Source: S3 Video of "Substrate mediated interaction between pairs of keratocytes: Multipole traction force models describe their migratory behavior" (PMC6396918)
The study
The authors culture epithelial keratocytes from Molly fish scales, plate them on soft gelatin gels with fluorescent beads embedded in the top surface, and use traction force microscopy and simple mechanical models to study how pairs of cells move when they are near each other.

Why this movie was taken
It is one of three example cell pairs (accompanying Fig 2C); an isolated cell is shown separately. It is a computed map, not a raw microscope image. Cell outlines were traced from Leica modulated contrast images. The grey irregular mesh inside each outline is the calculation grid. Red arrows are the traction each cell applies to the gel, calculated from bead displacements and set to zero outside the cells; arrow length shows local magnitude. In the matching figure, the separate red reference arrow is 1000 N/m² and the black bar 10 µm; probably the same here. Images were acquired every 10 s; the printed clock starts at 0 s. The gel stiffness for this pair is not stated.

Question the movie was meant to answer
How do the paths and traction patterns of two keratocytes moving near each other behave over time?

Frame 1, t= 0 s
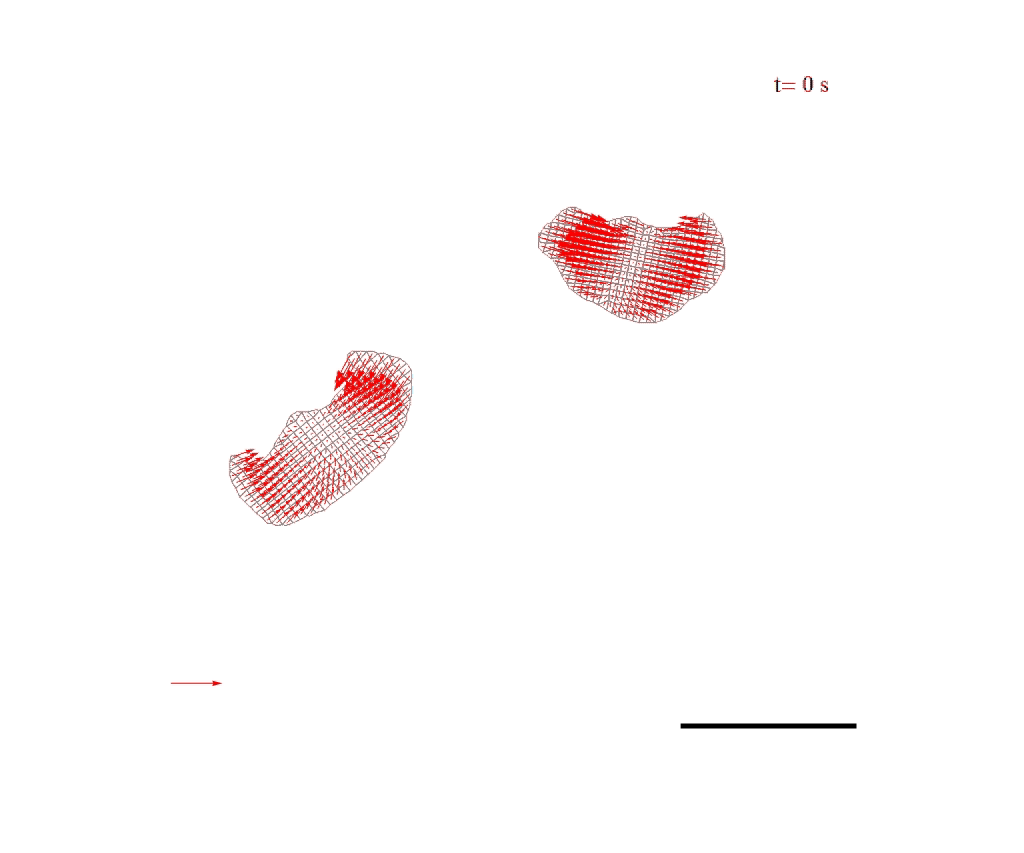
Two fish epidermal keratocytes are sitting about one cell width apart on a soft gelatin gel, each already polarised and pulling on it. Keratocytes are known to glide by steady actin polymerisation in a broad front lamellipodium, with adhesions gripping the substrate and myosin II contracting the actin network toward the rear and sides. Contraction across the cell body makes the two lateral flanks pull against each other, which helps retract the rear and holds the wide crescent shape.

Both cells show that pattern: traction is concentrated in the flanks and points inward, while a central band pulls very little and the convex front pulls only weakly. The more compact cell has strong arrows over much of both flanks. Its more elongated neighbour pulls hardest near the rear corner of the flank nearer the other cell, so its load looks less even. Each cell's forces seem roughly self-balanced, as expected when drag is negligible.

The convex edges predict headings that converge ahead of the pair, although one frame cannot show motion. The cells do not touch, so any early influence would have to pass through the deformed gel or a soluble signal. The experiment asks whether proximity, and perhaps later contact, alters path or traction.

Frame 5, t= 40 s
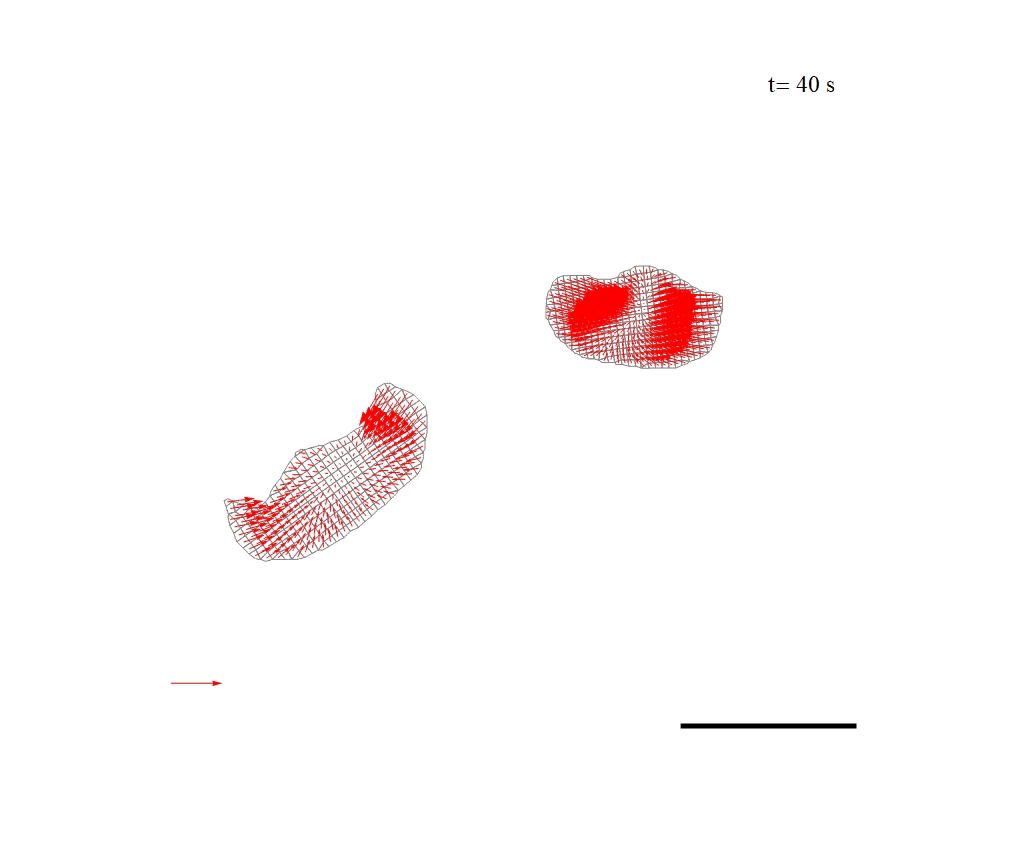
Both cells are now crawling, but only the compact one goes straight where its convex front points. It has moved about 3 µm and its neighbour about 2 µm, if the bar is 10 µm. The elongated cell drifts toward its far wing rather than squarely along its front, so for now its centre moves nearly parallel to its neighbour's. The gap narrows from about 10 to 8.5 µm mainly because the compact cell, starting farther back, gains on it; they do not touch.

The compact cell moves unevenly: its front advances throughout and the rear of its far flank follows early, while the rear corner nearer its neighbour holds until about 20 s, skewing the cell. That corner then comes forward and the cell shortens front to back. Adhesions there probably resisted until actomyosin tension broke them; in other keratocytes, the two sides can alternate this way. Nothing here shows that the neighbour caused the delay.

Traction in both cells eases at 10–20 s, then strengthens, most in the compact cell's flanks, although its finer grid at 40 s packs arrows together and exaggerates the rise. The shared dip could be coincidence, mechanical coupling through the gel or a calculation effect. Inward flank pulling persists throughout, so the cells move without abandoning their basic force pattern.

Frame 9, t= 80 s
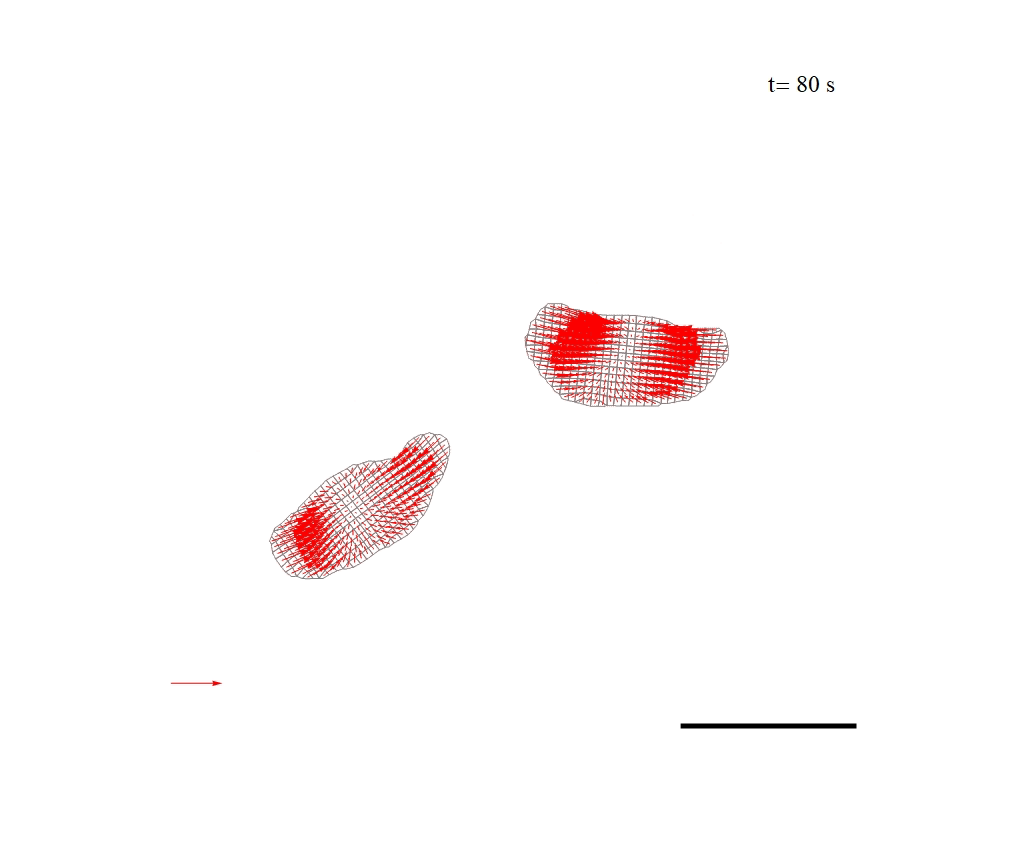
Both cells keep gliding by advancing the front and freeing the rear in separate patches, and the gap narrows to about 6 µm without contact or a clear turn. The elongated cell now shows left-right alternation of its own: its near rear corner comes forward first while the far corner holds until 60 s, then jumps nearly 2 µm by 70 s, leaving the cell shorter. Its strongest traction moves from the near flank to the far one. Because this load stays high after retraction, contraction has probably re-engaged adhesions further in, though uneven grid spacing exaggerates the concentration.

In the compact cell the middle of the rear retracts first, leaving the near corner trailing under inward load at 60 s. That corner also comes forward by 70 s, as the front surges, and the far corner follows. The cell widens by about 1.5 µm, yet its flanks still pull against each other. The near-simultaneous retractions could reflect coupling through the gel, but one coincidence cannot establish it.

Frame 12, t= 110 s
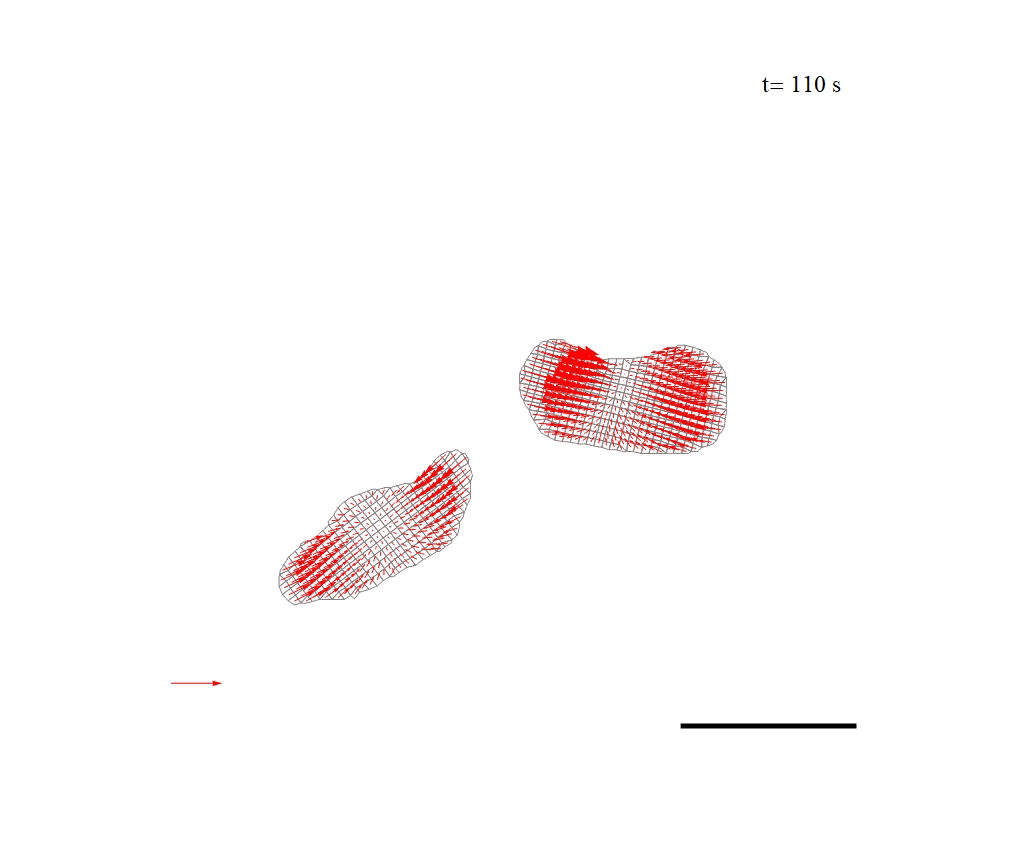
Both keratocytes now advance their wings and centre out of step, as adhesion and contraction shift around each cell. In the compact cell, both rear corners come forward by 90 s while the middle of the rear, probably loaded by the cell body, lags as a bump. The middle then catches up, moving about 1.3 µm between 100 and 110 s, as the far side of the front surges. That leaves the leading edge slightly tilted toward the neighbour's path, not yet an established turn.

The elongated cell briefly shortens as its far tip draws in, then spreads sideways through its near wing. Its far-flank traction falls and near-flank traction recovers by 110 s, evening the load.

Traction again eases in both cells at 100 s before partly recovering. A second shared dip makes coupling through the gel worth considering, but a calculation effect remains possible. The gap is now about 4 µm, without contact.

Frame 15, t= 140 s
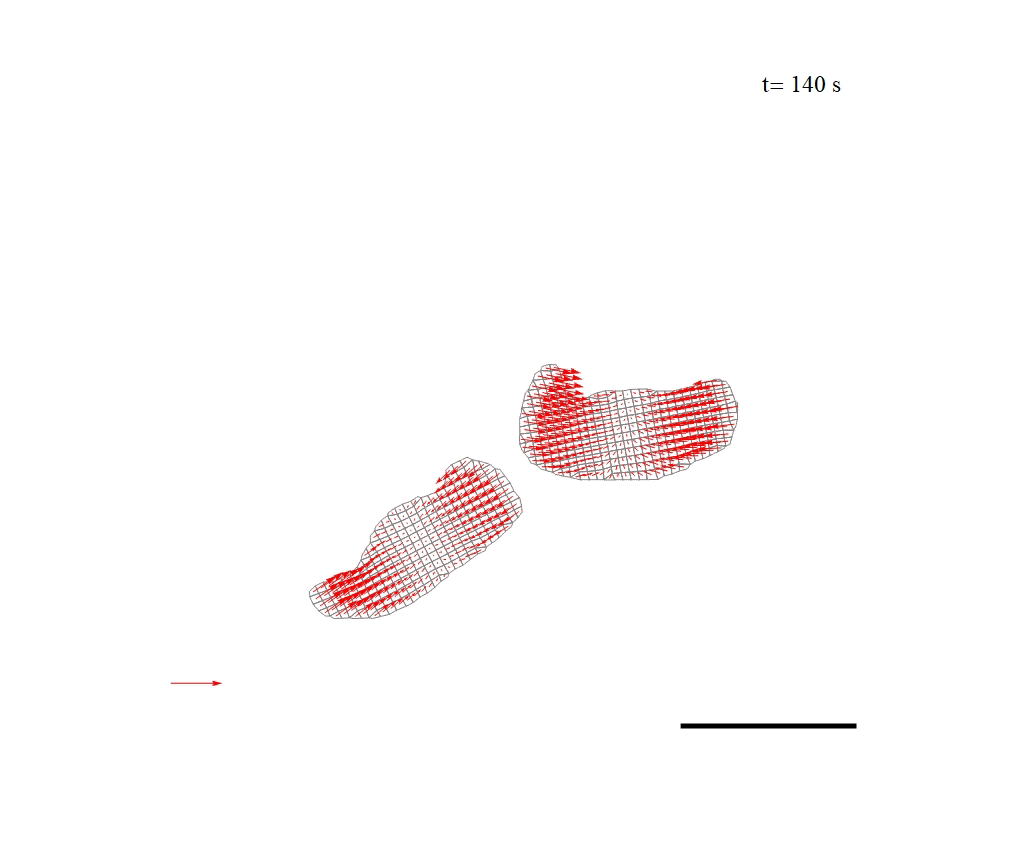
The two cells come within about 1.5 µm of each other without touching, mainly because the elongated cell extends its near wing toward the compact cell. Its centre bulges forward first. After 120 s the near wing surges about 2.5 µm in 20 s and broadens, while the far wing narrows into a trailing end. Probably actin growth dominates the near side while far-side adhesions resist. The cell therefore slides partly along its own long axis, with no sign yet of avoidance. Its near-flank traction spreads over a wider area with shorter arrows, and far-flank load recovers by 140 s.

In the compact cell the far rear corner jumps forward nearly 2 µm by 120 s. The near corner stays put to 130 s under strong inward load, then comes forward about 1 µm as that load eases, consistent with adhesions giving way. Its front tilt has gone, so the tilt noted at 110 s was a fluctuation rather than a turn. Both cells keep their flanks pulling inward, so proximity has not changed the basic force pattern.

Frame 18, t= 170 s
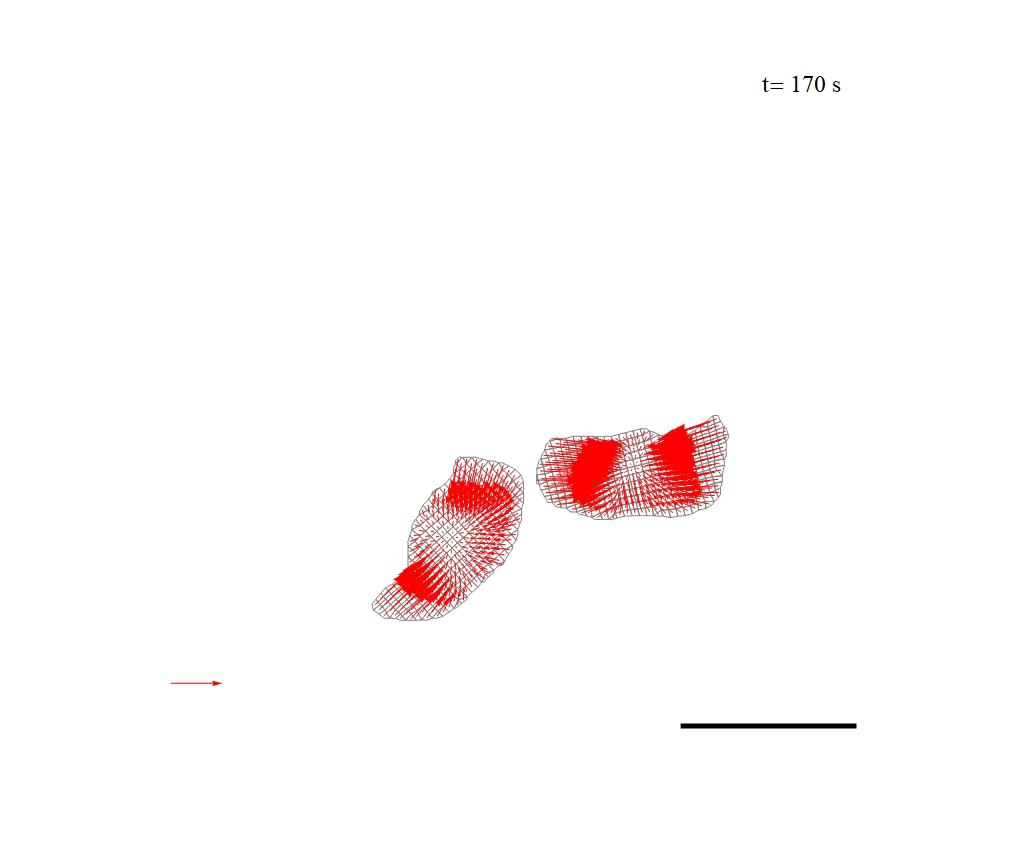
The elongated cell stops sliding lengthwise and begins to swing toward its neighbour. Its near wing holds while its trailing far end draws in about 3.5 µm, shortening the cell and rotating its front by nearly 20° toward the compact cell's path. Adhesions at the near wing probably act as a pivot, but whether the neighbour halts that wing or it simply stalls cannot be told.

In the compact cell the main release of the near rear corner comes now, after only a partial one by 140 s: it springs forward about 3 µm by 150 s, removing the hooked rear. The far corner then lags, drawn into a point by 170 s, as the front slows and the cell narrows by about 1.5 µm.

The elongated cell also pulls harder than at any earlier time: from 150 s its arrows cover roughly twice the area seen at 140 s, too large a rise for its slightly finer grid to explain alone. Stronger contraction against held adhesions could produce both the load and the stall, although the compact cell's traction climbs from its 140 s low too. Strong traction shifts inward from the tips in both, and the elongated cell's pattern becomes more radial. The gap falls below 1 µm without visible contact, though tracing could miss a thin lamellipodial overlap.

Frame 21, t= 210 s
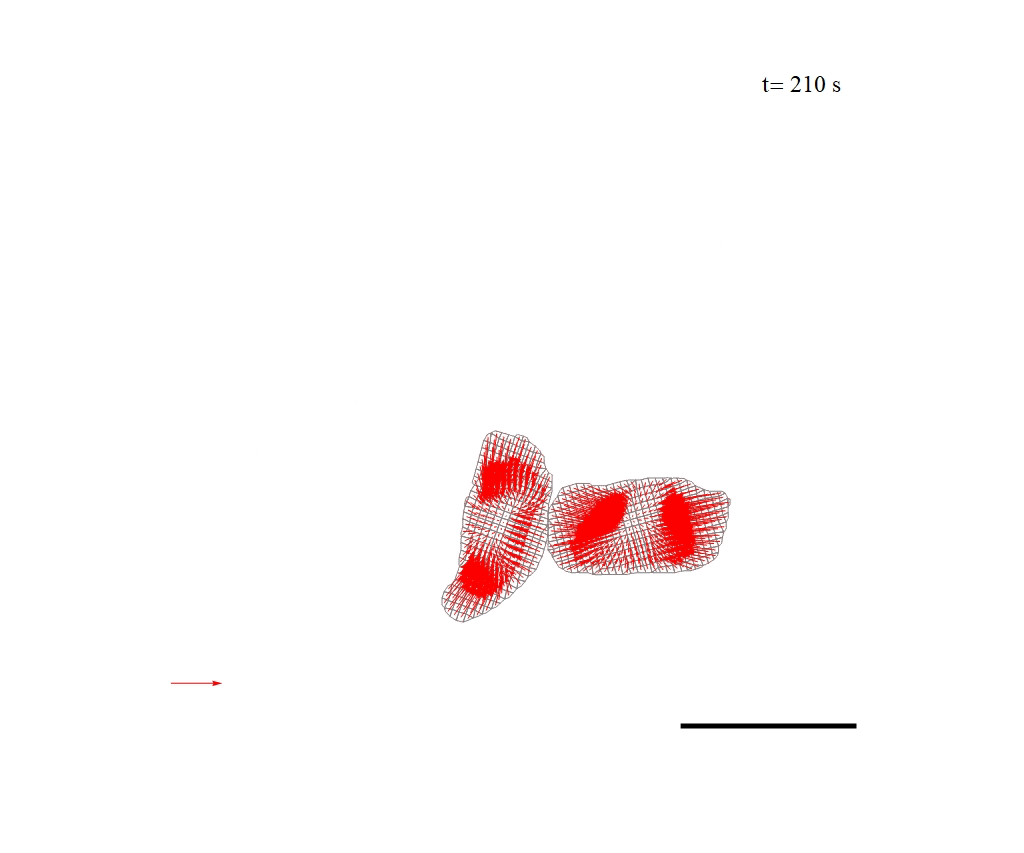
The two keratocytes make contact, and neither recoils. No map is shown for 180 s, so contact forms somewhere between 170 and 190 s. By 190 s the traced edges meet at a point, the elongated cell's front against the compact cell's near tip; by 210 s they lie along each other for roughly 3–4 µm.

The elongated cell completes its swing. Its near wing, no longer stalled, extends nearly 2 µm behind the compact cell, and its far rear corner jumps about 3 µm forward between 190 and 200 s. With the front pausing, the cell becomes thinner front to back. From 200 to 210 s that front advances about 0.5 µm as the compact cell's near edge yields similarly and flattens: probably pushing, though coincident retraction is possible. The compact cell frees its lagging far corner and still glides about 3 µm along its original course.

Traction in the compact cell drops to about half at 190 s and recovers by 200 s. Its neighbour's eases less, with no sharp minimum between 190 and 200 s, and both pull strongly by 210 s, exaggerated by finer grids. These timings neither establish nor rule out coupling. Flanks still pull inward, and the elongated cell's front pulls away from the contact, but these maps cannot show whether the cells adhere.

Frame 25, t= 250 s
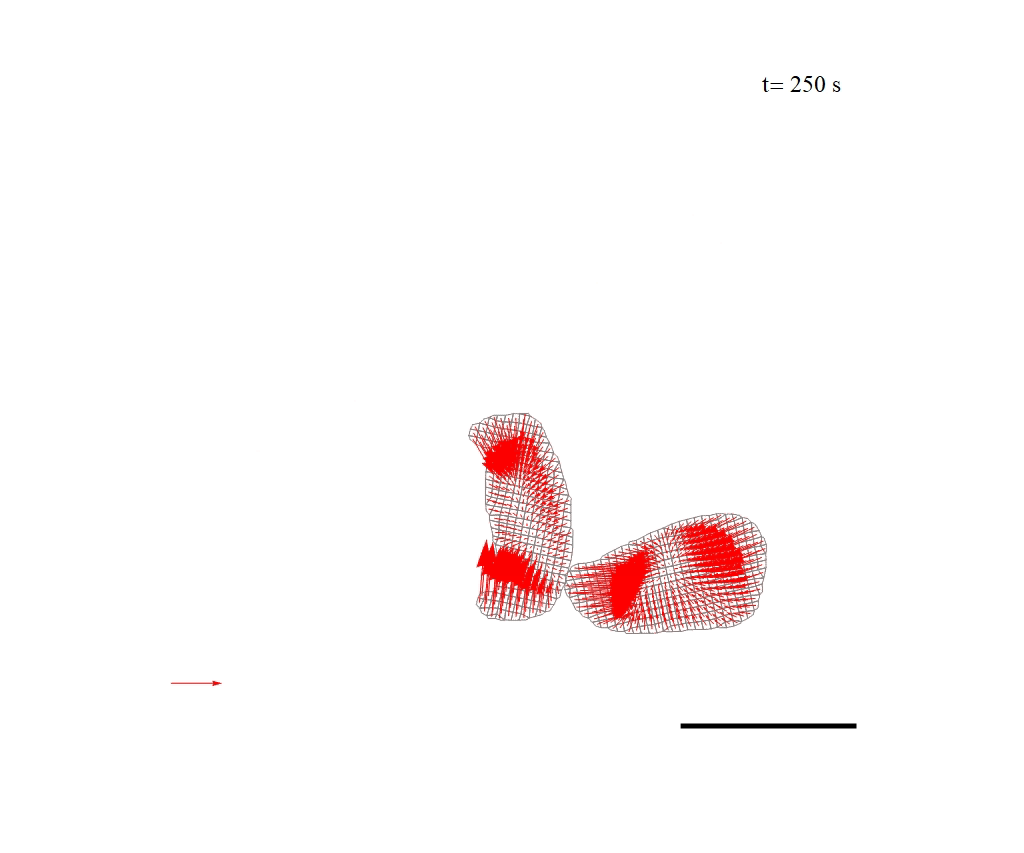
The contacting cells now slide past each other, and both change heading. The compact cell's near rear corner springs about 3 µm forward by 220 s, while its far wing spreads about 2 µm sideways by 240 s. Near side ahead of far side, its front tilts away from its neighbour by roughly 10–15° and it glides diagonally. Pressure from the neighbour's front could cause this, but uneven adhesion release also steers isolated keratocytes.

The elongated cell keeps rotating, so its front now faces across the compact cell's wake. Its front advances about 1 µm, and the wing behind the compact cell stretches lengthwise. The opposite rear corner holds until 230 s, then jumps about 2 µm under inward load, probably as adhesions fail.

Contact shrinks to nearly a point and slides along the elongated cell's edge, arguing against a firm junction. Traction falls in both cells at 220 s, perhaps partly from the coarser grid, then recovers with flanks still pulling inward: contact redirects movement without dismantling the contractile pattern.

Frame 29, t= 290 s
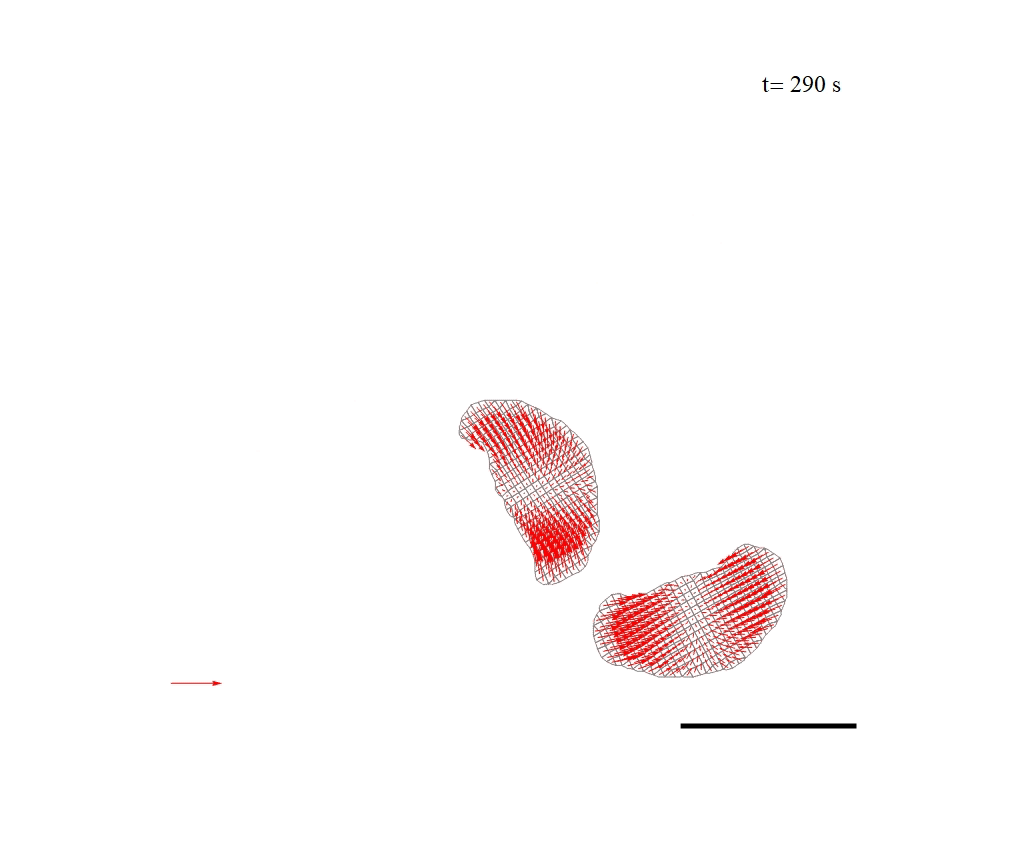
The two keratocytes lose their last contact by 260 s and leave with their fronts facing apart and about 2 µm between them. The compact cell's near tip slips free within one 10 s step, briefly drawn into a point under inward traction, with no visible tether, which supports weak or absent adhesion between them. That wing then rounds and broadens, probably as actin protrusion resumes, while the far rear corner comes forward after 260 s. The cell recovers a fairly symmetric crescent with its front still tilted 20–25° away from its neighbour. From 260 to 290 s, though, its centre moves almost along its original course as the near wing fills out, so the tilted front has not yet produced a steady new path.

The elongated cell's front bulges about 0.7 µm as its neighbour leaves, perhaps because an obstruction is gone. Its loaded rear corner nearer the neighbour jumps by 270 s, holds, then jumps again by 290 s, while the opposite wing spreads. These turn the front roughly 25° further in the same direction, now away from the departing cell.

Traction peaks in both at 280 s, then drops and spreads evenly by 290 s, though grid changes affect this. The opposing flank pattern outlasts contact.

